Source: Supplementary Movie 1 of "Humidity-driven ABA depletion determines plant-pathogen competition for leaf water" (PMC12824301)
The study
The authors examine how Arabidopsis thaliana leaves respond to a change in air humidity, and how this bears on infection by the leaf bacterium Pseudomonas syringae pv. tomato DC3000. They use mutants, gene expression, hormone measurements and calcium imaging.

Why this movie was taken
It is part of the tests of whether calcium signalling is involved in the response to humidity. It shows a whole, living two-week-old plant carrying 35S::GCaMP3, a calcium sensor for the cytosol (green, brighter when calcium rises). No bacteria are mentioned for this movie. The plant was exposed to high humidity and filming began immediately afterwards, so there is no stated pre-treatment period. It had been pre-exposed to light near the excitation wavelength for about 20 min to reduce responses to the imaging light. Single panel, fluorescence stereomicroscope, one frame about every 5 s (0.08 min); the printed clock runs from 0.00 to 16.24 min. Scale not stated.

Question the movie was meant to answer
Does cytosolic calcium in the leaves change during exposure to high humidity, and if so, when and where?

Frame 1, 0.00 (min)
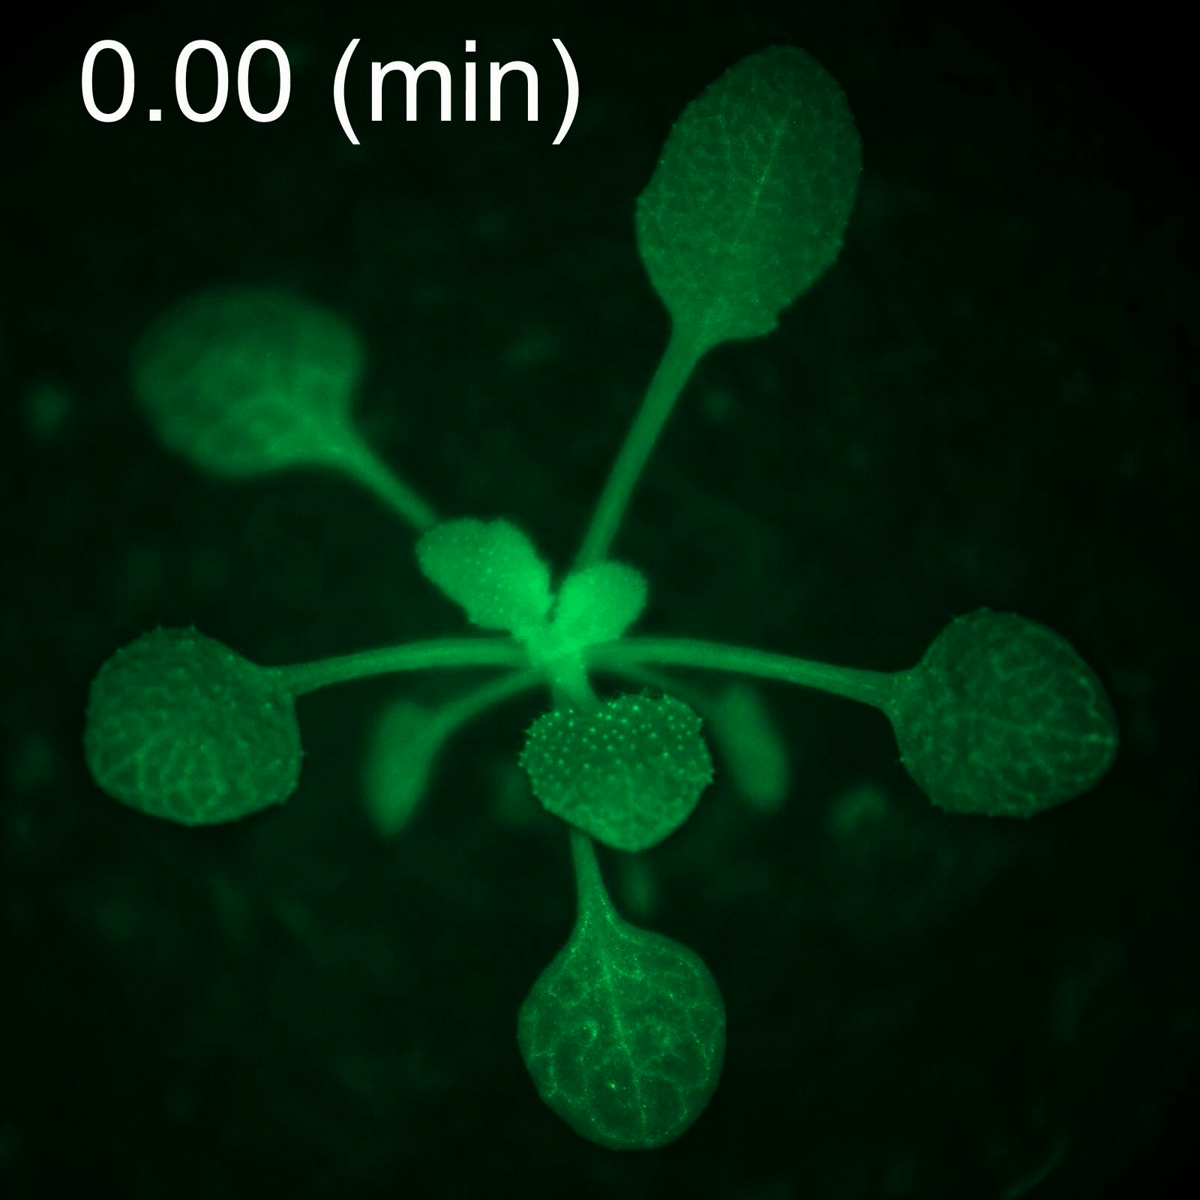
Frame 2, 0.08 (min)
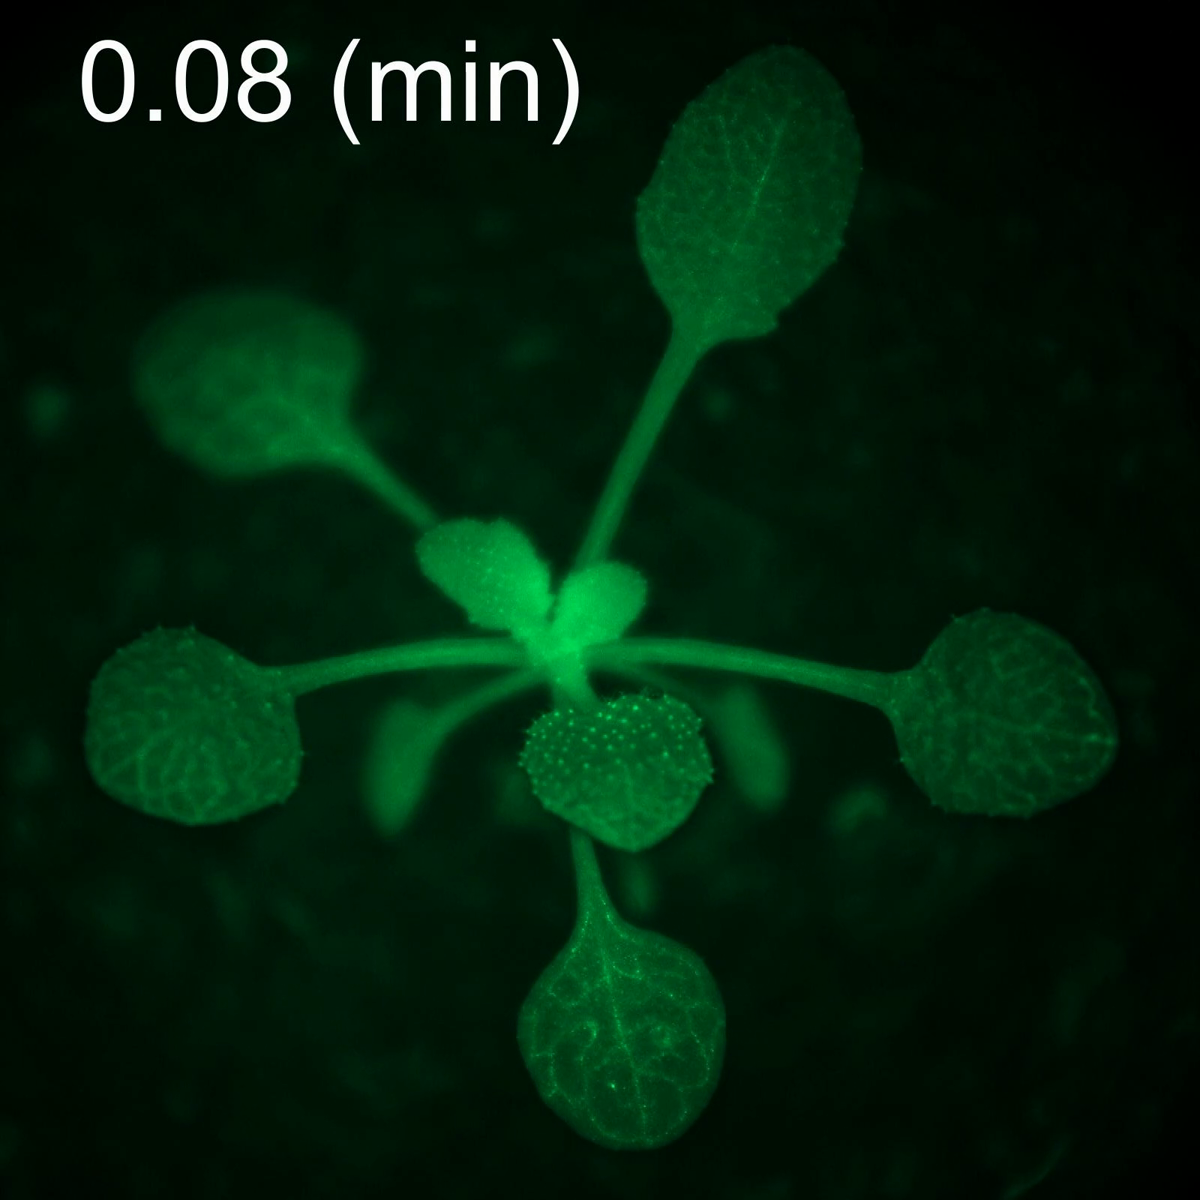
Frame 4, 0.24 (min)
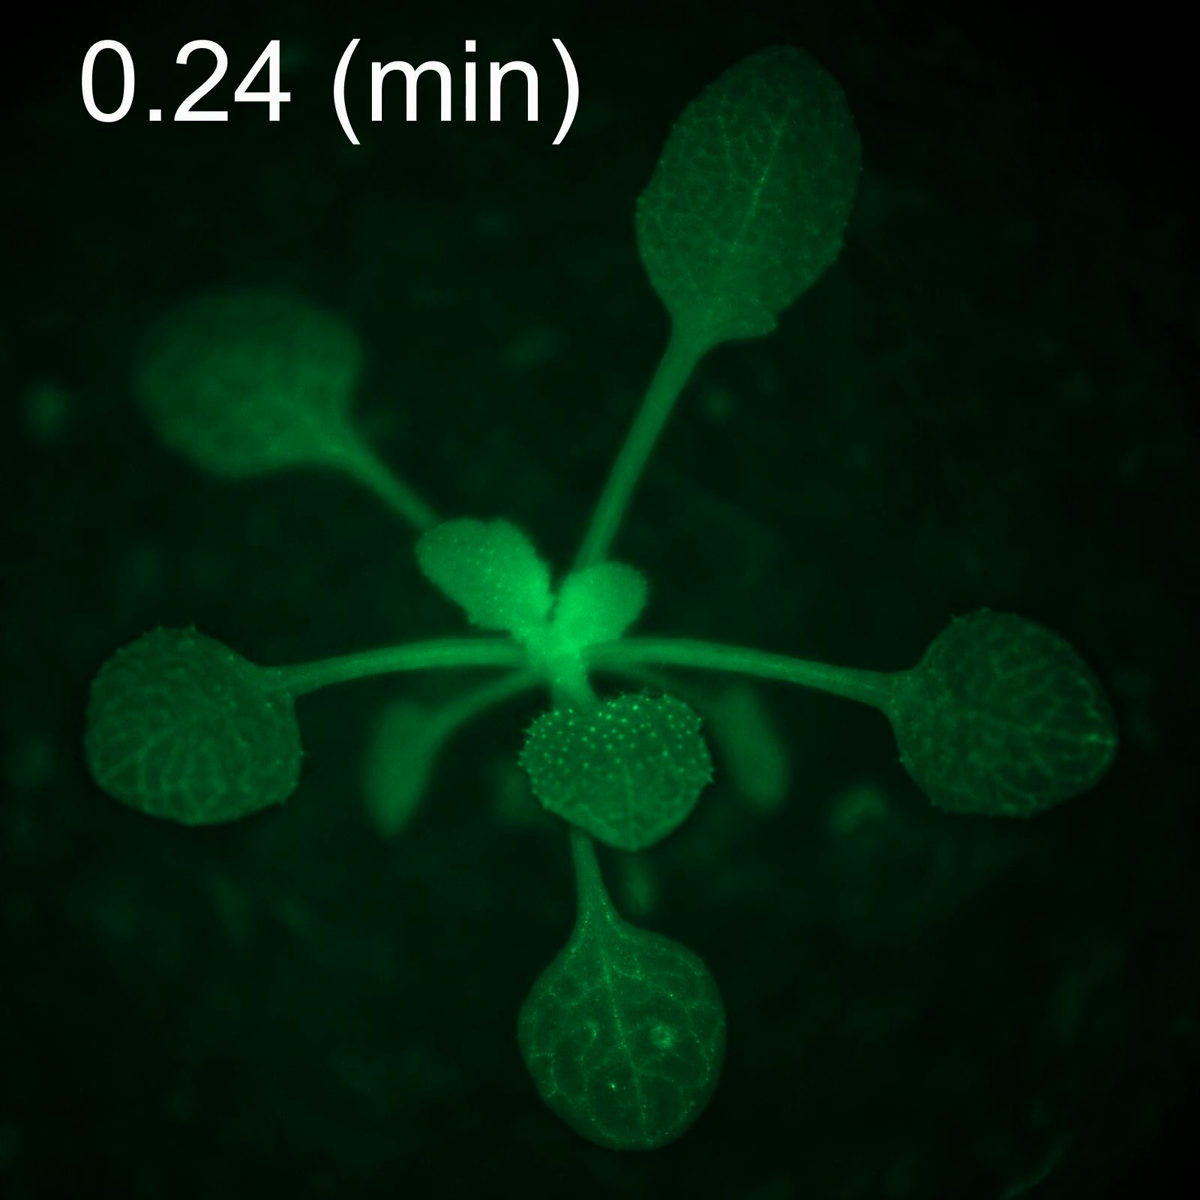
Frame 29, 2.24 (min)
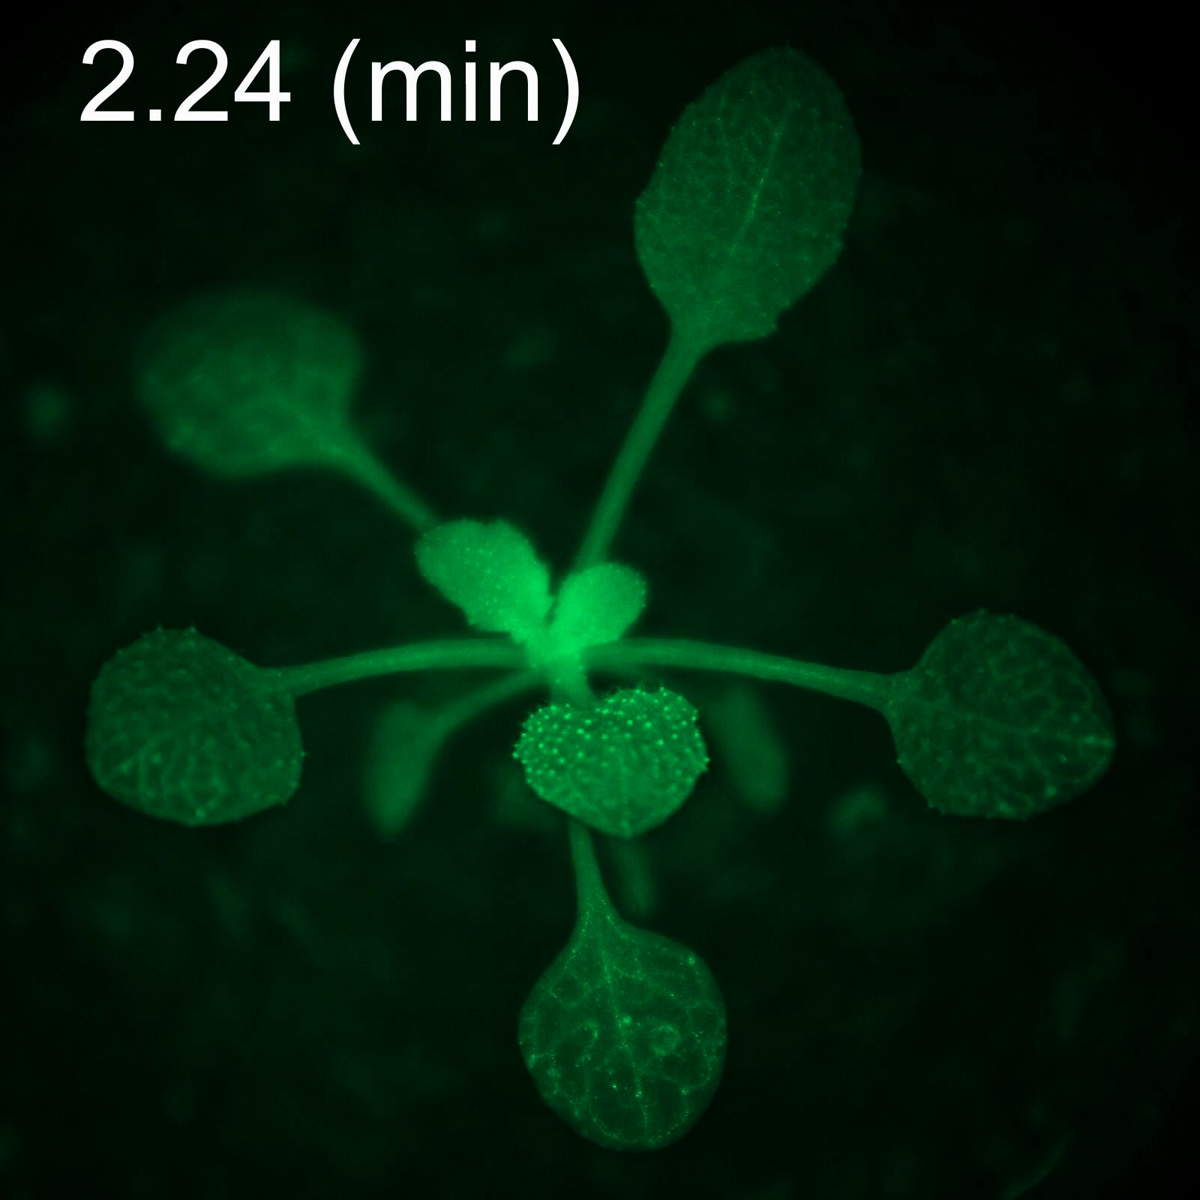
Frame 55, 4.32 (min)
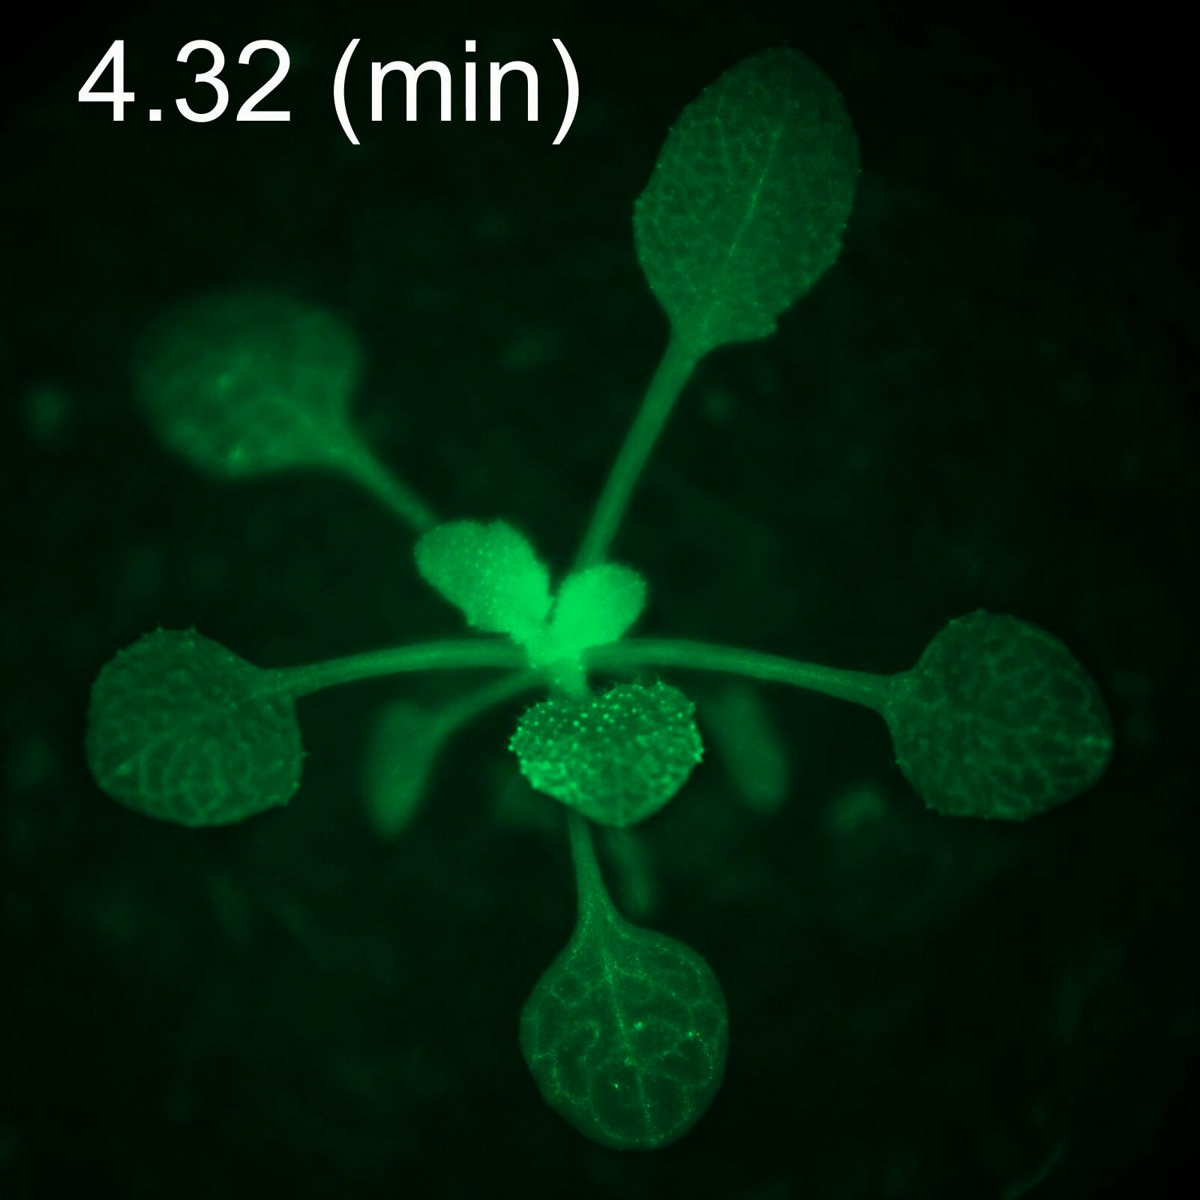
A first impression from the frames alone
The same site beside a cotyledon midrib fires repeatedly, with a partner site across the midrib. Seen: at time zero GCaMP3 is already raised in patches on both sides of the midrib. By 0.24 min one brightens while the other fades. The bright one opens into a slowly expanding ring with a dimmer centre, a ring or arc returns at that site at about 7.4 to 10 min, and arcs flank the midrib at about 12 to 13.7 min. Established: regenerative calcium waves need a trigger, short-range recruitment and a recovery period. Inference: these may be persistent pacemaker-like foci, with minutes-long recovery, in a blade whose overall response is small. The paired arrangement could instead reflect vein loops or a handling mark such as forceps contact.

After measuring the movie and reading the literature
One leaf spot launches two calcium rings
In one plant, one small patch of one leaf blade sent out a spreading wave of raised calcium twice, about seven minutes apart, while the supposed partner spot across the midrib was mostly an unchanging loop of vein.

What cannot be tested comes first. The paper has one movie of one plant, no dry-air movie, no handling record and no close view. Cause and mechanism stay open, and everything below concerns one patch on one blade (n = 1 focus, 2 launches).

Half of the first reader's finding holds. Beside the midrib of the lower blade, within a hooked vein loop, a patch sends out a wave of raised cytosolic calcium twice. The first is under way at or within seconds of the first frame, peaks at about 0.6 min and moves outward while the centre dims. The patch is quiet from about 4 to 6 min. A small spot then lights at about 6.2 min and spreads to a similar limit by about 9 min. The second wave is weaker and about half as fast. Of 356 other positions on this blade, none reaches either amplitude.

Three results narrow this. The fitted origins are about 5 pixels apart and their bootstrap intervals do not overlap, so this is one patch, not one proven cell. In the first window, distance-time order elsewhere on the blade comes close to that at the focus (0.69 against 0.73), so timing alone would not prove a ring there; amplitude and the plain image do. And the later rise at the patch does not travel. I count two waves. With one interval, 'pacemaker' is a guess.

The other half fails. The partner across the midrib is a fixed hook of vein with too few responding pixels for a front, and the late arcs are largely vein loops brightening with the blade.

A similar ring appears once on the upper leaf at 9.9-11.5 min, during that leaf's large response. The ring itself is thus not peculiar to this blade; the repeat is.

Rings of this form are known from aphid punctures (PMC8700420) and flicked trichomes (PMC8904797), and secondary rises from aphid feeding sites (PMC5614317). My best account, an inference at about 0.5, is a small injured or stimulated patch re-excited as the humidity response began. Two separate waves in one weak patch, a hidden insect, a droplet or a pacemaker are not excluded.

Supplementary Fig. 7a shows the first event at 01:00 as an unlabelled bright spot; 7b averages over leaves; the repeat is neither described nor plotted in what I read. I score it as a new case of a known kind. Next: film many unhandled blades in steady dry and humid air, stain for dead cells, and ask whether waves recur from the same patch.

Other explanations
1. Two separate local waves in the same excitable patch, with no lasting focus. For: bootstrap origins 5 px apart without overlap; similar ring on the upper leaf. Against: of 356 other positions on this blade none reaches the amplitude of either event. About 0.2.
2. Intrinsic pacemaker-like focus with minutes-long recovery. For: same patch, quiet gap, weaker second wave. Against: one interval only, third rise does not travel, origins shifted. About 0.1.
3. Live surface cause: small insect or mite, or a condensing droplet. For: aphid rings look alike; container walls were sprayed in the general humidity protocol. Against: nothing seen; aphid rings last about 30 s against about 2 min here. About 0.12.
4. Optical artefact (focus, drift, light step). Against: expansion after registration, nearby vein detail unaltered. About 0.03.
5. Linked pair of sites across the midrib. Against: the left hook is static vein, no ring. Under 0.03.
6. Event 2 triggered by the flash at (635,1039), 6.08 min, 31 px away. For: it comes just before. Against: the front starts centrally; other spots 25-42 px away at 4.3-5.3 min started nothing. Low, not excluded.

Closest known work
NEAREST, opened: PMC8700420, ring-like calcium waves from aphid punctures in Arabidopsis leaves: point origin, recovered centre, mean area 4.09 x 10^4 square micrometres, about 4 micrometres/s, about 30 s. Same: form and local extent. Differs: known cause, shorter; the passages read do not describe one place firing twice.
Opened: PMC5614317, 35S::GCaMP3 with a feeding aphid: local rise, secondary increases in some experiments. Same: sensor, repeated rise at one site. Differs: aphid present; no comparison of origins in the passages read.
Opened: PMC8904797, 35S::GCaMP3, concentric waves from a flicked or brushed trichome at 1.0 micrometre/s. Differs: applied stimulus, trichome at the centre.
Title and opening only: PMC12411437 (CNGC2/4 in wound signals). PMC10582025: keyword search only, no match. Hussain et al., PNAS 2024: cited in the source, not found or opened.
LEFT AS NEW: one patch in one blade relaunching a travelling wave, second one slower, with no local stimulus applied by the authors.

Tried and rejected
- Partner site as a ring source: rejected.
- Third ring at 12-13.7 min: rejected; the rise does not travel.
- Single exact origin: not upheld; bootstrap intervals do not overlap. My earlier Spearman values of 0.87 and 0.86 were maximised over centres and are not a test on their own; bootstrap medians of the equivalent linear fit are 0.75 and 0.85.
- Peak maps correlate at 0.71, which partly reflects the two similar discs.
- Drift, saturation, blade-wide brightening as the cause: rejected.
- Diffusion versus constant speed: not separated (R2 for r squared vs r: 0.92 vs 0.86, 0.94 vs 0.98, 0.97 vs 0.98).
- Speeds in micrometres: not given, no scale stated.
- Spot count: the 44 detections in this blade include the two waves themselves, so about 42 other spots.
- Cotyledon identity: smooth margin and closed vein loops fit, but small blurred organs under the rosette could be the cotyledons; left open.

